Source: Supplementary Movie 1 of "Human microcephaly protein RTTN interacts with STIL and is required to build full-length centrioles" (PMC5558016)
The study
The authors remove or deplete RTTN, a centrosome-associated protein, in cultured human cells and test what it does in centriole formation. The cells here are RPE1 (hTERT-immortalised human retinal pigment epithelial cells) with both RTTN and p53 knocked out by CRISPR/Cas9; p53 was removed too because RTTN-/- RPE1 cells do not survive with wild-type p53.

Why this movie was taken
To follow a centriolar protein in living knockout cells through the cell cycle. The cells express GFP-CP110 (CP110 is a centriolar protein; presumably the green channel) and mCherry-H2B (histone H2B, marks chromosomes; presumably red), delivered by lentivirus in a doxycycline-inducible vector. Single panel, live confocal imaging, 100x oil objective, 37 °C, 5% CO2; Z-stacks were reconstructed in software. The printed clock runs from 00:00 to 06:05 over 74 frames, which fits hours:minutes with 5 min per frame, though the unit is not stated. No scale bar is visible in the first and last frames. No control cells are shown.

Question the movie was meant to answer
Does the GFP-CP110 signal in these cells change with cell-cycle stage, and if so, when and how?

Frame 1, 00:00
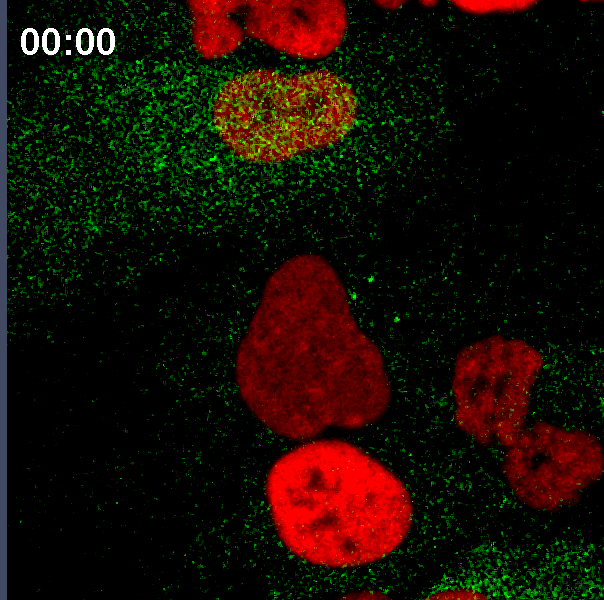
These RPE1 cells lack RTTN, and the movie asks whether they can still build and keep centrioles. Normally a cell enters the cycle with two centrioles, each seeds one procentriole in S phase, and the two resulting pairs organise the spindle poles before being shared between the daughters. CP110 caps the distal end of centrioles, so compact GFP-CP110 foci should report centriole-like structures, while mCherry-H2B shows cell-cycle stage through chromatin. Losing p53 lets cells with defective centrosomes keep cycling, so successive stages can be followed. Because doxycycline drives the transgene, a change in foci should mainly reflect assembly, loss or protein turnover rather than the native promoter.

All the clearly visible nuclei are in interphase, with decondensed chromatin and smooth borders, and several have dark, H2B-poor nucleoli. The large pear-shaped nucleus has few obvious nucleoli; it may be in late S or G2, but size alone cannot prove that, since the cell could be polyploid. About three GFP-CP110 foci lie beside it, probably in its cytoplasm, and are spread out rather than tightly paired. Neighbours show mainly diffuse, unevenly expressed signal, without equally clear foci. The lobed nuclei could reflect earlier faulty mitoses, though no division has been seen yet.

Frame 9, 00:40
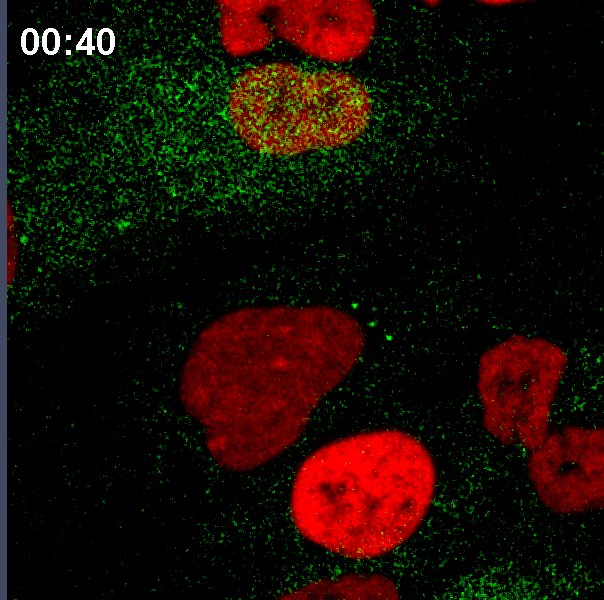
The large cell is still in interphase and keeps its GFP-CP110 foci for at least 40 minutes, so they behave like lasting assemblies rather than chance bright specks. CP110 is probably anchored on centrioles or centriole-like structures. Two or three foci can be made out at different moments, and three are clear again at 00:40. The dips are more likely weak detection or foci leaving focus than loss and rebuilding.

The nucleus holds its position and shape loosely until about 00:25, then turns and deforms so that its narrow end points toward the foci. They stay just outside it, in a loose row. Interphase nuclei are often turned by dynein pulling along microtubules, and by actomyosin forces, through links across the nuclear envelope; which acts here cannot be seen. Its H2B shows no clear condensation, and its neighbours are also in interphase, so there is no sign of mitotic entry yet. This is the interphase reference for any later change in CP110.

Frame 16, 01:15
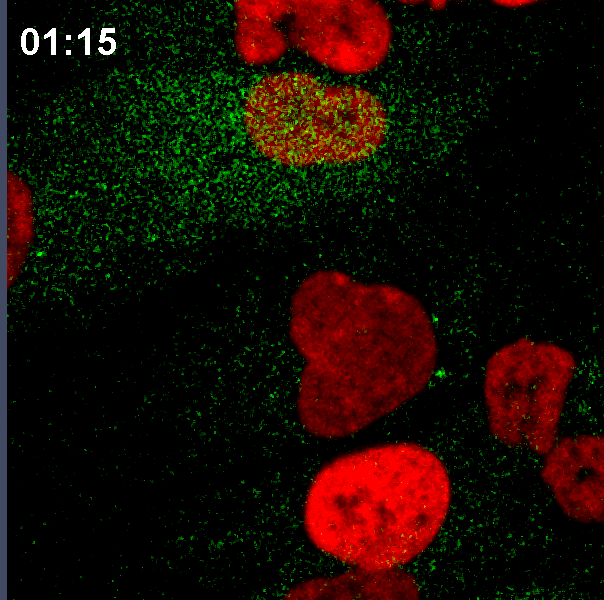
The large cell is still in interphase, but its nucleus is now turning steadily. A marked H2B-bright lobe on its far side swings round to the top while the narrow end sweeps through well over 90° in 35 minutes. The GFP-CP110 foci do not turn with it and stay on the same side of the cell, so the narrow end pointing at them at 00:40 was a passing orientation. They are therefore cytoplasmic and not fixed to one patch of nuclear envelope.

The nucleus also advances toward the foci until some touch its edge. Microtubule-based dynein pulling at the envelope probably drives both movements. In other cells such dynein draws nucleus and centrosomes together before mitosis, but the uncondensed H2B gives no proof of late G2.

CP110 shows no lasting loss: at 01:05 and 01:10 one focus overlies the nucleus, probably above or below it, with two at its border. Only two are clear at 01:15, within the earlier variation.

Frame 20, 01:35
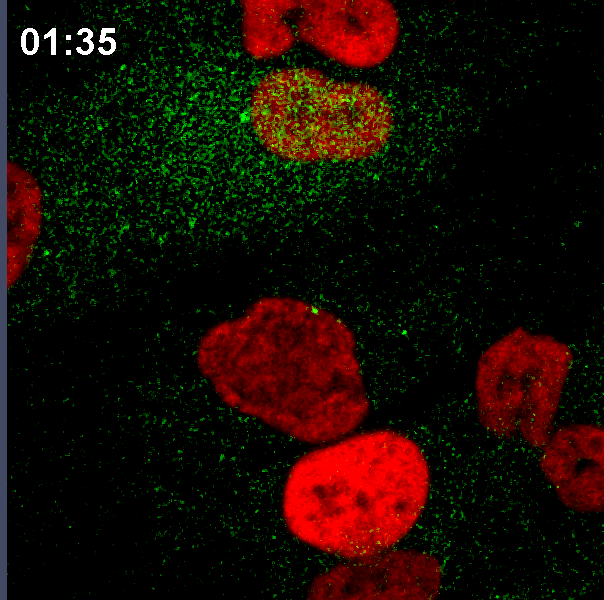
The large cell has probably begun early prophase. Its chromatin is mostly fine-grained at 01:15 but grows coarser from about 01:25, and by 01:35 H2B forms a mottled network with darker gaps and a brighter rim. Neighbouring nuclei keep their texture, which argues against a general focus change. Condensin-driven compaction under rising CDK1 activity would explain this, but no separate chromosomes are visible. The sharp nuclear border suggests the envelope is still intact.

The nucleus turns and shifts abruptly away from its earlier position between 01:30 and 01:35, by about a third of its width. The GFP-CP110 foci probably move with it: the two seen at 01:35, one at the nuclear edge and one out in the cytoplasm, have the same spacing and direction as the outer two at 01:30, as if the whole perinuclear region were pulled across. Their identities are not certain, so this does not show that any one focus is tethered to the envelope.

CP110 foci therefore persist into early condensation. Three can be made out from 01:20 to 01:30, one of them lying over the nucleus, which supports missed detection at 01:15; only two are clear at 01:35, so loss of the third is unproven.

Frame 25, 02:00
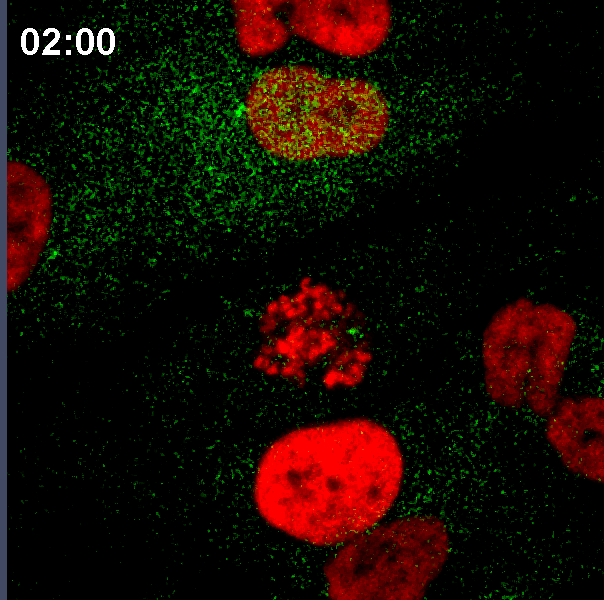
The large cell completes prophase and enters prometaphase, confirming the suspected mitotic entry. Its chromatin thickens from mottled at 01:40 into beaded threads by 01:50-01:55, as expected of condensin-driven compaction under CDK1. Between 01:55 and 02:00 the smooth nuclear outline disappears and discrete chromosomes gather into a smaller, uneven cluster. The envelope has most likely broken down, allowing microtubules to reach the chromosomes, while neighbours remain in interphase.

The nucleus swings away at 01:40 and leaves the GFP-CP110 foci behind, two clear and a third fainter, then returns toward them by 01:45, so none is firmly fixed to the envelope. From 01:45 only one focus is prominent; it has a small partner speck at 01:50, reaches the nuclear edge by 01:55 and lies at the margin of the chromosomes at 02:00. At 02:00 a fainter speck sits across the chromosomes from it, as two spindle poles might, but it is seen in that frame only and no microtubules are labelled.

CP110 thus persists through envelope breakdown, with fewer visible foci. Clustering, movement out of focus as the cell rounds, or real loss could explain this; in other human cells, SCF-cyclin F degrades CP110 in G2.

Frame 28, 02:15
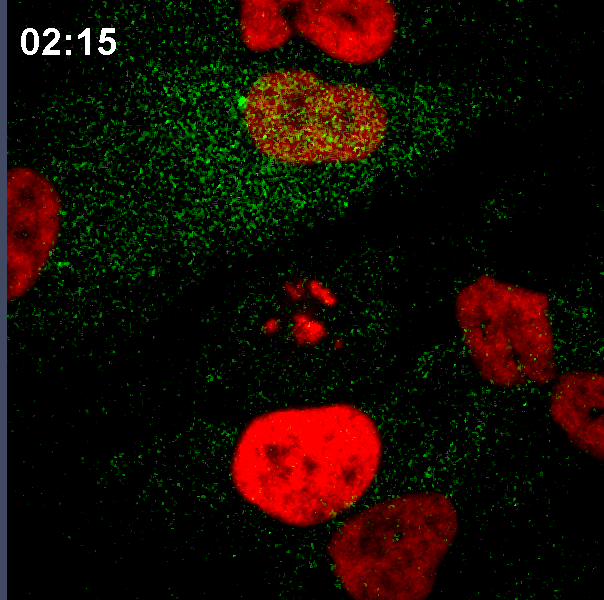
The large cell stays in prometaphase, its chromosomes compacting and regrouping without forming a metaphase plate. By 02:05 the scattered H2B pieces have become a dense central clump with separate groups around it, as expected if microtubules are now pulling on kinetochores, though no spindle is labelled. By 02:10-02:15 only a few clumps remain visible. DNA cannot vanish this fast, so the cell has most likely rounded up, lifting most chromosomes out of the imaged depth while its flat neighbours stay sharp.

The last GFP-CP110 focus lies beside the central clump at 02:05 as a looser patch of close specks, and is not distinguishable from cytoplasmic background at 02:10 or 02:15. The spot opposite it at 02:00 is not seen again either. It disappears as the chromosomes do, so leaving focus explains this as well as centriole disassembly or CP110 loss. Two interphase neighbours keep theirs over the same minutes: the bilobed nucleus has a focus at its edge, clearest at 02:15, and so does the nucleus at the far side of that cell. Detection has therefore not failed generally.

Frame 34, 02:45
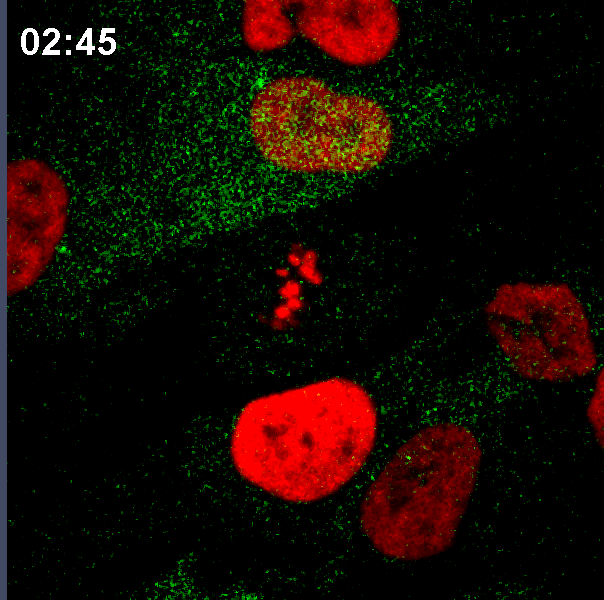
The large cell draws its scattered chromosomes into a narrow, knobbly band, most likely an imperfect metaphase plate seen edge-on. The separate clumps of 02:15 join into an elongated cluster by 02:25-02:30 and narrow by 02:35, after which the band tilts slightly but does not split. A bipolar spindle would produce this by balancing pulling and pushing forces on the chromosomes, though no microtubules are labelled. Gaps and uneven lumps remain about 45 minutes after envelope breakdown, longer than RPE1 cells usually take to reach anaphase, so unattached kinetochores are probably keeping the spindle checkpoint active.

No lasting GFP-CP110 focus appears at either expected pole, while interphase neighbours, including the bilobed one, keep theirs beside the nucleus. With chromosomes back in view, centriole disassembly or CP110 loss becomes more likely, but poles outside the imaged depth remain possible. If centrioles are gone, chromatin-driven (Ran-GTP) and augmin-dependent microtubule assembly could still build the spindle, as in other acentriolar cells.

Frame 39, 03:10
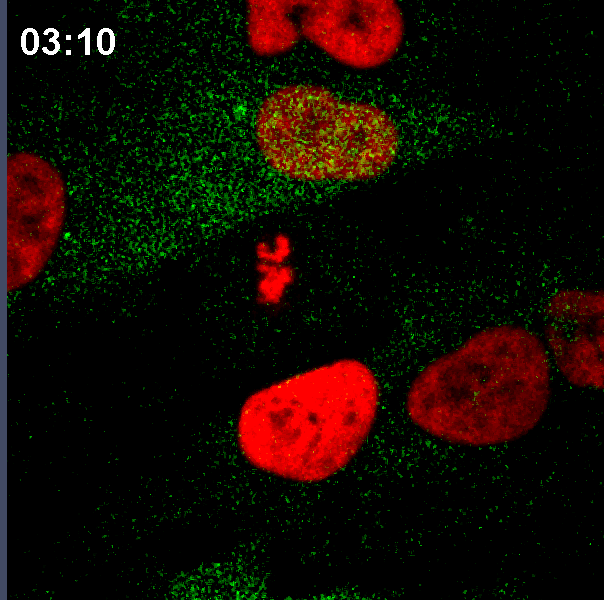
The large cell pulls its chromosomes into a tighter metaphase plate but does not enter anaphase. The gaps in the H2B band mostly close by 02:50-02:55, and the band then shortens and turns more upright, as expected if remaining chromosomes are becoming bi-oriented. A notch and uneven edges at 03:10 leave alignment imperfect, and the chromatin has not split into two sets. About 70 minutes after envelope breakdown, the cell is probably still held by the spindle checkpoint.

No steady GFP-CP110 focus appears on either side of the plate. Because the plate looks edge-on, both poles should lie at a similar depth, so foci hidden out of focus become a weaker explanation. Two interphase neighbours still keep foci beside their nuclei, which argues against general bleaching. Real loss is now likelier, but centriole disassembly and CP110 release look alike here. Human cells lacking delta- or epsilon-tubulin also form unstable centrioles, but theirs mostly last into mitosis and disintegrate on the way to G1 (PMC5653238); here the signal goes earlier, in prometaphase. In other work on RTTN-null RPE1 cells, CEP120-positive bodies remain near abnormal spindle poles (PMC8229632), so CP110 may be lost without the whole structure going.

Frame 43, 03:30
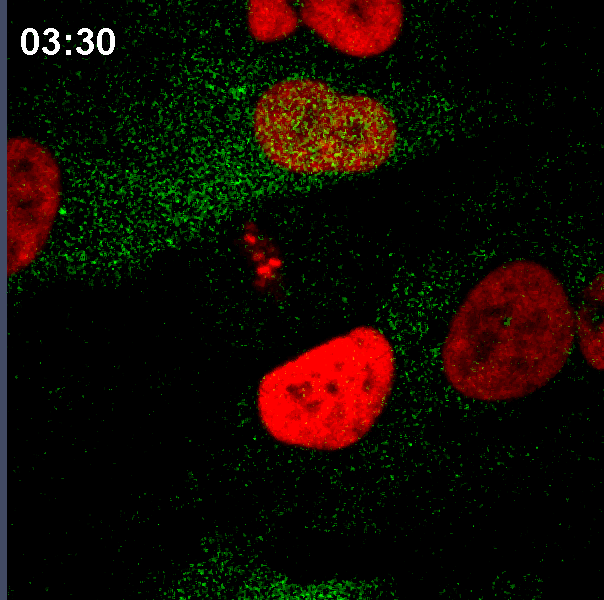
The large cell is still in mitosis about 90 minutes after envelope breakdown, with no sign of anaphase. Its H2B band tilts and resolves into separate knobs by 03:20. It then dims from one end, leaving only a few bright lumps at 03:30, but never parts into two opposing sets. The chromosomes are probably drifting out of the imaged depth as the spindle rocks or the rounded cell shifts, since its interphase neighbours stay sharp. Chromosomes may also be slipping out of alignment under an unstable spindle, or sister chromatids separating through cohesion fatigue, as in other prolonged arrests. These frames cannot separate those possibilities.

No steady GFP-CP110 focus appears beside the chromosomes. This adds little evidence for loss, because the poles may now be out of view too; my 03:10 argument that they lay at the plate's depth holds best for the earlier, sharper plate. Two interphase neighbours still show foci beside their nuclei, clearest at 03:20, though these flicker, so one frame's absence means little.

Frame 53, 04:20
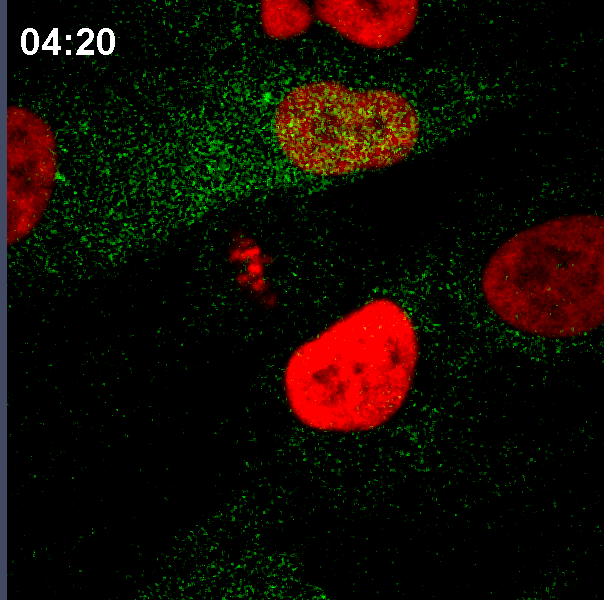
The large cell is still held in mitosis, about 140 minutes after envelope breakdown, and its chromosomes repeatedly tighten and loosen without entering anaphase. The H2B band fills back in by 03:40 and forms a narrow plate at 03:45. It spreads into a wedge with a chromosome off to one side at 03:55, then becomes a knobby band that partly dims again. This recovery makes drift out of focus the best explanation for the 03:30 dimming and weakens cohesion fatigue. Bipolar forces probably persist, but attachments stay too unstable to satisfy the checkpoint.

Even beside the sharp 03:45 plate, no steady GFP-CP110 focus marks a pole, while two interphase neighbours keep theirs. This again favours real loss, though tilted poles could still be hidden. In other RPE1 work, mitoses longer than about 100 minutes trigger p53-dependent arrest of the daughters through 53BP1 and USP28, a delay response that could explain why RTTN loss is tolerated only without p53.

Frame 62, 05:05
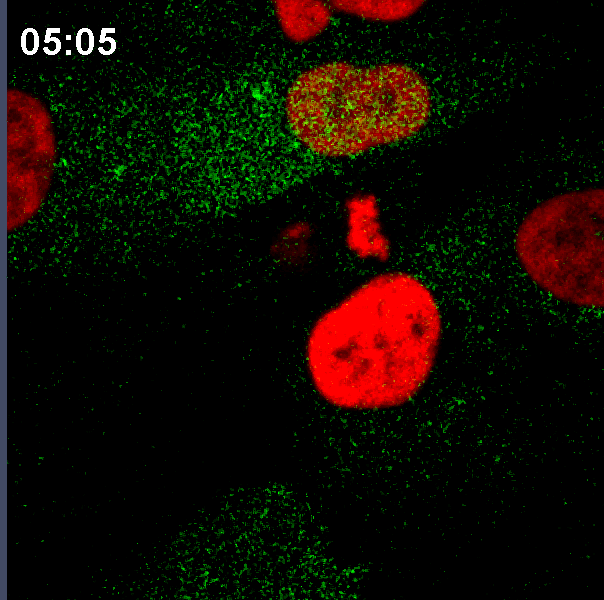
The large cell enters anaphase at last, about 175 minutes after envelope breakdown. Its chromosomes remain a knobby, changing band through 04:50, with several still loose beside it. By 04:55 a compact H2B bar has moved off toward the neighbour and a fainter mass lies across the gap; the second mass almost vanishes at 05:00 and is plain again at 05:05, a little further from the first. APC/C activation would explain this: separase cuts cohesin, then spindle elongation drives the sister sets apart. A bipolar spindle therefore probably formed, though in other RTTN-null RPE1 cells many bipolar spindles are unfocused or asymmetric (PMC8229632). Slippage without segregation would instead leave one decondensing mass. Because the fainter set goes and comes back within minutes, it is probably at another depth, as on a tilted spindle, so unequal DNA sharing or lagging chromosomes cannot be judged.

No clear GFP-CP110 focus accompanies either set, while both the bilobed neighbour and the one beyond it keep a juxtanuclear focus. Loss before division is more plausible, at least at the brighter set; the other pole may be hidden.

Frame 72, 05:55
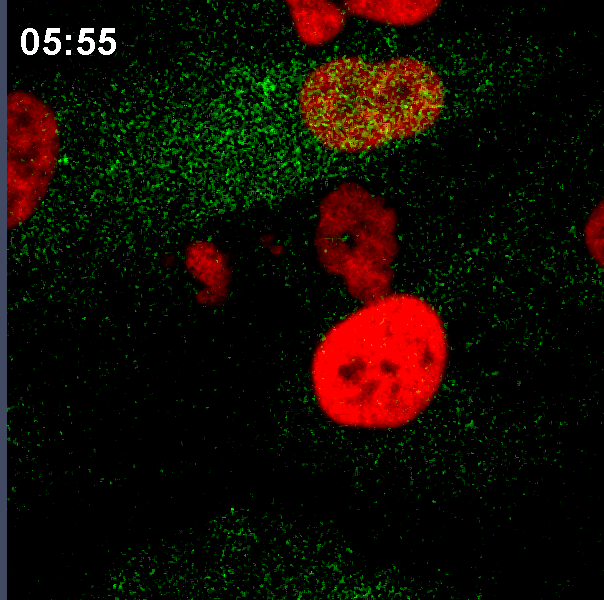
The large cell has completed anaphase and is rebuilding two daughter nuclei. Both chromatin masses are in view at 05:10-05:15, with similar area and H2B content, so the two sets received roughly comparable DNA as far as one depth can show. The one that comes to abut the bright neighbouring nucleus then dims and swells into an irregular, lobed nucleus by 05:40, as expected when CDK1 activity falls, condensin-driven compaction relaxes and the envelope reforms. The daughters move apart, probably as the cells respread, though no cleavage furrow is visible.

Segregation was imperfect. At 05:10 a strand of H2B reaches from one mass into the gap; fragments lie there from 05:15 and remain separate at 05:55, probably lagging chromosomes becoming micronuclei, a common result of faulty kinetochore attachments. The other daughter shrinks to about a fifth of its area by 05:35 and then grows again, too fast for real DNA change, so it is mostly drifting in depth.

Neither daughter shows a clear GFP-CP110 focus. Faint specks recur in a chromatin-free gap of the lobed nucleus, but barely exceed background, while the interphase neighbour at the far side keeps a distinct focus throughout. This fits centriole or CP110 loss during mitosis, without distinguishing them.

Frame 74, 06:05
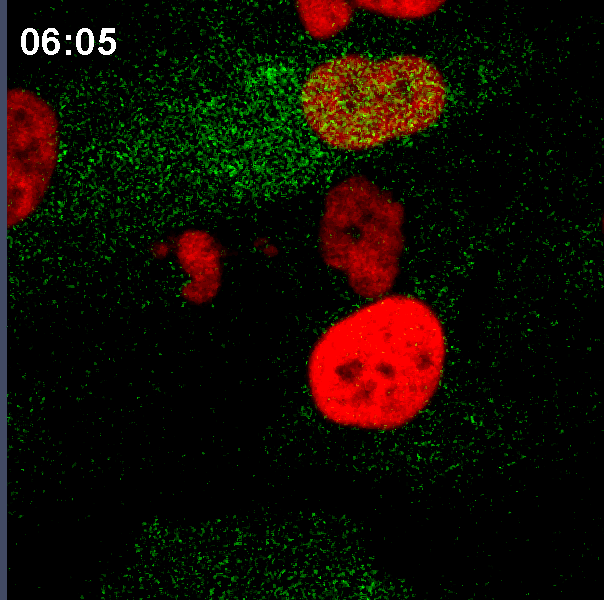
Both daughters continue rebuilding interphase nuclei. The larger one keeps its lobed outline with evenly spread chromatin; chromatin decompaction and nuclear import probably drove its swelling. The smaller one shows more of itself as a smooth, bent nucleus, regaining about three quarters of the area it had at 05:15, so this growth is largely a return into the imaged depth and says little about how much DNA it received. The H2B fragments between them remain separate, and another, beyond the smaller nucleus, becomes clearer. Missegregation was therefore not confined to the midzone, and these fragments are probably becoming micronuclei.

No lasting GFP-CP110 focus returns in either daughter. Specks in the larger nucleus's gap show at 06:00 but fade by 06:05, never exceeding background much. The neighbour at the far side still holds a clear focus at 06:00, weakening only at 06:05, and the bilobed one's blurs into its bright cytoplasm, so detection held until nearly the end.

Overall, CP110 foci persist through interphase and prophase, then disappear in prometaphase. This fits centriole-like structures that form without RTTN but do not keep their CP110 through mitosis, whether they disassemble or only shed it. Without RTTN-positive controls or a second centriole marker, one division cannot establish RTTN as the cause.

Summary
Centrioles normally pass intact through mitosis, organising the spindle poles before the daughters inherit them. This RTTN/p53 double-knockout RPE1 cell does not visibly preserve its CP110 assemblies. During interphase (00:00 to about 01:20) it carries two or three separate GFP-CP110 foci near a turning nucleus. Chromatin condenses from about 01:25, and the nuclear envelope probably breaks down at 01:55-02:00. Only one focus is prominent from 01:45; the last is seen beside the chromosomes at 02:05 and is not distinguishable from 02:10. Chromosomes form an imperfect plate by 02:35 that tightens and loosens for over two hours, probably because unstable attachments sustain the spindle checkpoint. Two chromatin masses separate between 04:50 and 04:55, so a bipolar spindle probably formed, perhaps through chromatin- and augmin-driven microtubule assembly or around centriolar remnants that lack CP110. By 06:05 the daughters rebuild nuclei, leaving H2B fragments outside them, without a lasting CP110 focus. Without p53, such daughters could continue cycling, but the movie ends too early to show this.

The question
Yes, in this cell, but the movie answers only partly. GFP-CP110 foci persist through interphase (00:00) and early prophase (01:35), become fewer from 01:45, and disappear in prometaphase (02:05-02:10). None reliably accompanies the metaphase plates (02:45, 03:10, 03:45), segregating chromosomes (04:55-05:05) or daughters (06:05). An interphase neighbour keeps its focus until 06:00, so bleaching or failed detection cannot explain the loss. Here it coincides with chromosomes leaving the imaged depth, but a second knockout cell, in the paper's Supplementary Movie 2, behaves alike: its many CP110 foci last until the nuclear boundary is lost, are gone within about 5-10 minutes, and do not clearly return after division. Centriole disintegration, CP110 release and CP110 degradation remain indistinguishable; in other RTTN-null RPE1 cells CEP120-positive bodies still lie near mitotic poles (PMC8229632), so losing CP110 need not mean losing the whole structure. New formation of foci is not seen, and without RTTN-positive controls the loss cannot be attributed to RTTN.

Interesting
1. The interphase foci lie apart rather than in tight mother-procentriole pairs. They may be the primitive procentriole bodies described in RTTN-null cells, which carry early centriole proteins but lack POC5 and POC1B (PMC8229632), or may have lost cohesion; confidence is moderate. Centrin, SAS-6 and centriole-wall markers with expansion microscopy would test this, and following daughters into the next S phase would show whether foci re-form.

2. The cell takes about three hours from envelope breakdown to segregation and leaves H2B fragments between and beyond the daughters. Controls take about 30 minutes and centrosome-less RPE1 cells about 100 (PMC4946878), while the second knockout cell divides in about 75, so the delay varies. Inefficient spindle assembly could cause both delay and missegregation; confidence is high for the delay, moderate for missegregation, low for the cause. Tubulin and kinetochore imaging, MPS1 inhibition and RTTN re-expression would test this, with p53-null controls to exclude p53 loss and phototoxicity.

3. Before condensation, the nucleus turns well over 90° (00:40-01:15) without carrying the foci. Nuclear-envelope forces may be uncoupled from these assemblies; confidence is good for the motion, low for the meaning, since nucleus and foci probably shift together at 01:35. Labelled microtubules with dynein or LINC-complex inhibition, compared with RTTN-positive cells, would test this.

